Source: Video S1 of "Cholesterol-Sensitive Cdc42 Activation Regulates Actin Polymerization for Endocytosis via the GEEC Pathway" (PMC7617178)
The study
The authors work on how cells take up GPI-anchored proteins (proteins held in the outer leaflet of the membrane by a lipid) and fluid by a clathrin-independent route. They use fluorescence and electron microscopy to examine the small GTPase Cdc42, actin and cholesterol in this uptake.

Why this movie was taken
To look at Cdc42 and a GPI-anchored protein together in a living cell. CHO cells stably expressing GPI-anchored folate receptor (FRαTb line) were transfected with GFP-Cdc42 (green). The receptor was labelled with PLR, a lissamine rhodamine folate analogue (red), at about 1/20 of its saturating concentration. Overlap of the two colours appears yellow to orange. No drug treatment is mentioned. Imaging is dual-colour TIRF at 37°C, which lights only about the 100 nm nearest the coverslip and cannot separate surface membrane from vesicles just beneath it. Frames were recorded 1.5 s apart. The file opens with a title card; the legend says a whole-cell view is followed by a 2.5 times magnified area. White circles are drawn by the authors. The scale bar length in this file is uncertain.

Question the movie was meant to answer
How are GFP-Cdc42 and the labelled folate receptor distributed relative to each other at or near the plasma membrane, and how does this change over seconds?

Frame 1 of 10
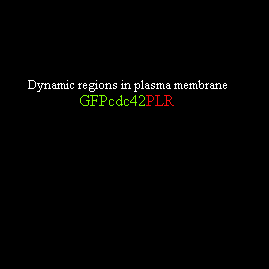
The system is the adherent, ventral plasma membrane of a living CHO cell, where a lipid-anchored receptor and a membrane-recruited GTPase sit on opposite faces of one bilayer. The folate receptor hangs from the outer leaflet by its GPI anchor, with no cytoplasmic tail to bind clathrin adaptors. Cdc42 works on the inner leaflet: its prenylated tail holds it there, GDI extracts it to the cytosol, and when GTP-bound it engages effectors that drive actin assembly. In other work, GPI-anchored proteins and fluid enter such cells through tubular, clathrin-independent carriers that need Cdc42 activity. Because the two proteins cannot touch directly, any shared patch must be coupled through lipids such as cholesterol, transmembrane linkers, cortical actin or a common membrane bud.

The experiment asks whether GFP-Cdc42 gathers where PLR-labelled receptor lies, and for how long. PLR at about 1/20 saturation reports only a fraction of receptors, so a site without PLR may still hold receptor. GFP-Cdc42 reports location, not nucleotide state, and loss of signal could mean inward movement, dispersal or dissociation.

No cell is visible yet; this title card names the two markers and announces "dynamic regions", the authors' description, still to be tested.

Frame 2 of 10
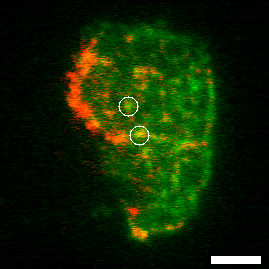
The cell spreads the two proteins differently across its footprint, yet they share much of their fine pattern inside it. GFP-Cdc42 covers most of the adherent membrane, with brighter streaks and one brighter margin, as expected for a GTPase present widely on the inner leaflet, plus some cytosolic protein within TIRF range. PLR-labelled receptor is densest along the opposite margin and in a corner of the cell, with smaller patches inside. Its patchiness is exaggerated, because weak PLR signal is cut to zero over about half of the footprint. Folded or more closely attached membrane at that margin could raise PLR, but should raise membrane-bound Cdc42 too. The skewed ratio therefore suggests the proteins are distributed partly independently, unless uneven illumination or display scaling exaggerates it.

Inside the cell, small Cdc42 and PLR patches coincide far more often than chance. Both circled interior sites contain both markers, more strongly in the one nearer the receptor-rich margin, and similar uncircled patches exist. These are probably small membrane domains or forming carriers, though local membrane folds or vesicles just beneath the surface would look the same. A single time point cannot yet show their turnover.

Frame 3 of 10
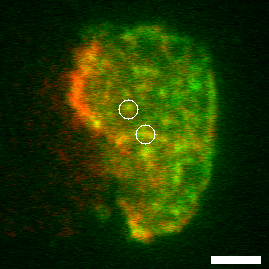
The cell keeps both circled sites as places where receptor and Cdc42 coincide, 1.5 s after the previous frame, so the association outlasts at least that interval. The upper patch stays essentially in place. The lower one is broader, with weaker receptor contrast, and its circle is centred slightly further from the receptor-rich margin. It could have changed shape or exchanged molecules with its surroundings. A fixed position would fit confinement by cortical actin or attachment to a membrane bud, but neither is visible.

The broad asymmetry also persists: receptor still dominates one margin and Cdc42 the opposite side. Near the lower end of the receptor-rich margin, a small site gains Cdc42 sharply, among the largest local Cdc42 gains in the cell, perhaps by recruitment from the cytosol. A patch just beyond the end of that margin, already rich in receptor, also gains Cdc42.

Interior PLR patches stand out less and the receptor looks more diffuse, but background outside the cell has risen in both channels and the cut-off on weak PLR is relaxed. Display or a haze in the field could therefore explain this without receptor dispersal, and no internalization can be claimed.

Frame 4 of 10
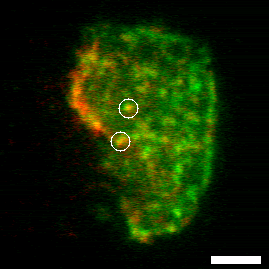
The cell keeps receptor and Cdc42 together at the upper circled site, where the receptor does the changing: PLR contrast rises there more than almost anywhere else in the cell, while Cdc42 stays at about twice the cell average. Receptor may be clustering into a standing Cdc42 site, or a receptor-bearing bud may be forming on it.

The lower circle now marks a different patch, just beyond the lower end of the receptor-rich margin, which was present but uncircled. Receptor was already dense there and Cdc42 has climbed over the last two intervals, about 3 s, consistent with Cdc42 joining membrane that already holds receptor. The site the lower circle marked before has lost Cdc42 and its distinct shape, through dispersal, inward movement or merging with the surrounding band.

On that margin, the small site has lost the Cdc42 excess it had 1.5 s earlier while receptor remains, consistent with Cdc42 exchanging with the cytosol faster than receptor leaves. The lower corner of the cell loses receptor signal with little change in Cdc42.

PLR-channel background has fallen again and interior patches stand out, supporting a display or background cause for the earlier diffuse look.

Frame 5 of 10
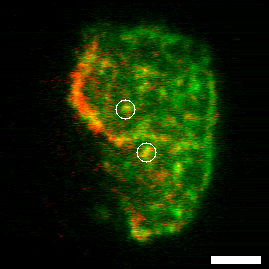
The cell adds receptor to a Cdc42 patch that stays in place. The lower circle now marks a different patch, further inside the cell. That patch was already there and rich in Cdc42, at about twice the cell average, and holds that level while its PLR-labelled receptor rises within 1.5 s. A neighbouring Cdc42-rich streak, further from the receptor-rich margin, shifts the same way. Receptor diffusing into an existing Cdc42 site fits this better than Cdc42 leaving. With so few receptors labelled, Cdc42 cannot be said to arrive first.

The receptor-rich margin also looks more PLR-dominated, so display scaling may contribute, though the shift is not uniform: the upper circled patch loses some receptor contrast while its Cdc42 stays nearly constant at the same place. A few receptors diffusing away, or noise in the sparse PLR signal, would fit. Inward movement of the whole patch should have dimmed Cdc42 as well, so uptake is not supported.

The previously circled patch persists, now joined to the margin by a continuous receptor-rich strip, so the circle's move does not mean it was internalized.

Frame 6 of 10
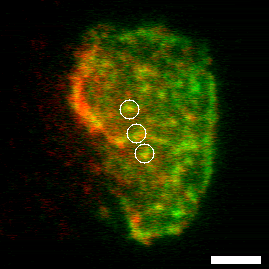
The cell returns receptor to the band running inward from the receptor-rich margin. The newly added middle circle marks the site the lower circle marked in the first two cell images, so this is a recurrence about 6 s after the first image. Its PLR contrast had faded and now rises again, while Cdc42 in it changes little. Lateral diffusion of receptor along the band could refill it. PLR signal has also risen outside the cell and across its interior, but receptor contrast falls at the other circled sites, so a general haze alone does not explain this local gain.

The upper patch keeps both markers in place, with Cdc42 steady. The lowest patch also stays in place, but loses much of the receptor contrast it gained 1.5 s earlier, leaving its overlap concentrated toward one side. Receptor therefore visits these sites for short periods while the Cdc42 patch remains. Confinement by cortical actin, or attachment to a bud, would probably hold the patches still.

Further inside, the Cdc42-rich streak noted earlier has become less distinct, consistent with dispersal, dissociation or inward movement. The three circled sites remain visible, so none shows completed uptake.

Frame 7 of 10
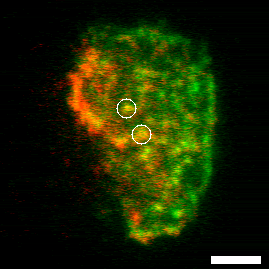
The cell concentrates Cdc42 at the site on the inward-running band, where receptor returned 1.5 s before. The overlap is now a rounder-looking, fuller patch: Cdc42 rises in it while receptor holds, and the neighbouring strip toward the receptor-rich margin loses Cdc42. Cdc42 may be moving along the band or binding afresh from the cytosol, making a shared domain or an early bud, though a carrier arriving just beneath the membrane, or the membrane settling closer to the coverslip, would look similar. PLR background outside the cell has fallen while the receptor stays, so background is an unlikely source of this site's earlier receptor gain.

The upper patch stays compact with both markers and nearly in place, one of several pairings that have now lasted through every image of the cell, 7.5 s. The lowest patch has lost its circle but not its proteins: it persists, with Cdc42 stronger than 1.5 s ago and receptor toward one side, so it was not internalized. The receptor-rich margin remains dominated by PLR, showing that dense receptor alone does not bring proportionate Cdc42.

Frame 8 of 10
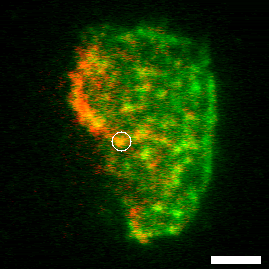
The cell keeps receptor and Cdc42 paired at the patch just beyond the lower end of the receptor-rich margin, now the only circled site. This is the patch first circled 6 s earlier, and it has stayed in place since. Receptor still dominates it and it looks more compact. Cdc42 strengthens on its outward side, but its core gains no more than the cell as a whole, where GFP brightens by about a fifth along with its background. Fresh recruitment to the patch is therefore only weakly supported.

The two sites that lost their circles keep both proteins, so neither was visibly internalized. The upper patch stays in place with Cdc42 about as concentrated as before; its receptor contrast drops slightly, which makes Cdc42 look relatively stronger. The band site is elongated again, losing Cdc42 on one side while the stretch nearer the margin gains it, as if Cdc42 shifts along the band. Its rounding was reversible and is weak evidence for an early bud. The persisting sites suggest local anchoring, perhaps by cortical actin, while their composition fluctuates.

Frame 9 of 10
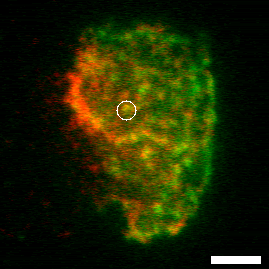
The cell extends its contact with the coverslip along its concave edge, between the receptor-rich margin and the lower corner. A rim of membrane carrying Cdc42 and PLR now reaches further out, toward a small isolated patch, and the visible footprint grows by about 3%. Cdc42 signal there rises from just over a third to about half of the cell average. A protruding edge, or an overhanging edge settling onto the glass, would each do this; Cdc42 promotes protrusion in other work, but its activity is not shown here.

The long-lived upper site, circled again, looks fainter, but Cdc42 dims by about a fifth across the whole cell and the site keeps nearly the same excess over its surroundings. The dimming is therefore no sign of uptake there.

The patch circled 1.5 s ago does change locally: it loses receptor contrast and some Cdc42, and merges into a receptor-rich strip running from the margin into the band. Receptor could be spreading laterally along a membrane fold or a domain organised by cortical actin.

PLR becomes relatively stronger across the cell and outside it, partly from background. The lower corner facing the Cdc42-rich side gains receptor beyond this general rise, perhaps through redistribution.

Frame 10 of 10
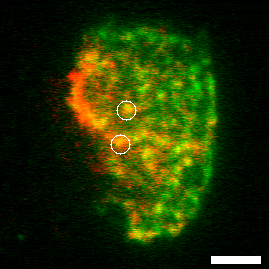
The cell keeps the receptor-Cdc42 pairing at the upper site, where both markers brighten into a rounder patch at nearly the same place. GFP recovers by about a third across the whole cell and PLR is stronger too, so the site's excess over its surroundings hardly changes. The pairing has simply lasted through all nine images of the cell, 12 s, with Cdc42 steady. Membrane held by cortical actin or a bud neck would fit, with exchange of molecules too fast or too small to see here.

The site just beyond the receptor-rich margin, circled again, is brighter, with receptor dominant and some Cdc42. It remains continuous with the margin and the band, and much of its gain is shared with the cell, so a fresh gathering of receptor is not clear.

The newly extended rim along the concave edge persists, so that gain in contact lasts at least 1.5 s. The lower corner looks more Cdc42-rich as GFP recovers everywhere, yet it keeps most of the receptor it gained 1.5 s ago.

The broad asymmetry remains. Across these frames, the two proteins share persistent, fluctuating sites, but no internalization is resolved.

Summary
The folate receptor sits in the outer leaflet by its GPI anchor. Cdc42 cycles between cytosol and inner leaflet, so shared patches need indirect coupling through lipids, linkers, cortical actin or a common bud. In other work, Cdc42 reaches forming carriers of this clathrin-independent route about 9 s before scission, together with a burst of actin (PMC5943408).

Frame 1 is a title card. Frames 2 to 10, 1.5 s apart, cover 12 s. The cell keeps receptor densest along one margin and Cdc42 relatively stronger toward the opposite side, while interior patches share both. The authors' circles alternate among four places that hardly move. The upper site holds Cdc42 at about twice the cell average throughout; its receptor rises in 4, then varies. The band site is paired in 2, fades by 4 and 5, regains receptor in 6 and Cdc42 in 7, and loses receptor in 9. The site beyond the receptor-rich margin gains Cdc42 from 2 to 4 and merges into a strip in 9. The inner site gains receptor in 5 and loses much of it in 6. One small site on the receptor-rich margin flashes with Cdc42 in frame 3 only. In 9 and 10 the concave edge extends its contact. No uptake is resolved.

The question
The movie answers largely yes for overlap. Fine receptor and Cdc42 patterns coincide well above chance in every cell frame, although their large-scale distributions differ: the receptor-rich margin holds proportionately less Cdc42, and some Cdc42-rich spots near the opposite margin show almost no PLR, which argues against simple bleed-through. Over seconds the places persist while the marker balance changes, with receptor varying most at the upper and inner sites. A 12 s window may be too short to follow one carrier from start to scission.

Whole-cell brightness and background vary between frames, with PLR haze highest in 3, 6 and 9 and Cdc42 dimmer in 9, so the upper site's fading in 9 and recovery in 10 are mostly not local. Overlap does not show binding, Cdc42 activity or internalization, and TIRF cannot separate surface from nearby vesicles. All nine images show the whole cell; the magnified view in the legend is absent.

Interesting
1. Cdc42 at the upper site is steadier than in most of the membrane, while receptor signal there fluctuates. It may be a standing Cdc42 platform that receptors visit, though sparse PLR is noisy. In another cell of this study, circled actin foci stayed in place for at least 12 s, some with little Cdc42. I am confident of persistence, unsure of cause. Test: pH-sensitive receptor labelling with Cdc42 and an actin marker, then actin or cholesterol perturbation.

2. The receptor-rich margin faces diffuse PLR signal beyond the cell, strongest in frames 3, 6 and 9. An overlapping untransfected neighbour would carry receptor without GFP-Cdc42, so part of the asymmetry may not belong to this cell. Uneven illumination or background could also explain it. A small isolated patch off the concave edge carries both markers, so it probably belongs to this cell. Test: a whole-membrane dye with brightfield, on isolated cells.

3. An oval area near the Cdc42-rich margin stays poor in PLR and about a fifth below the cell average in Cdc42 in every cell frame. The membrane may arch away from the coverslip, or a structure may exclude receptor. I am confident it persists, unsure why. Test: interference reflection with a membrane dye and a paxillin marker.

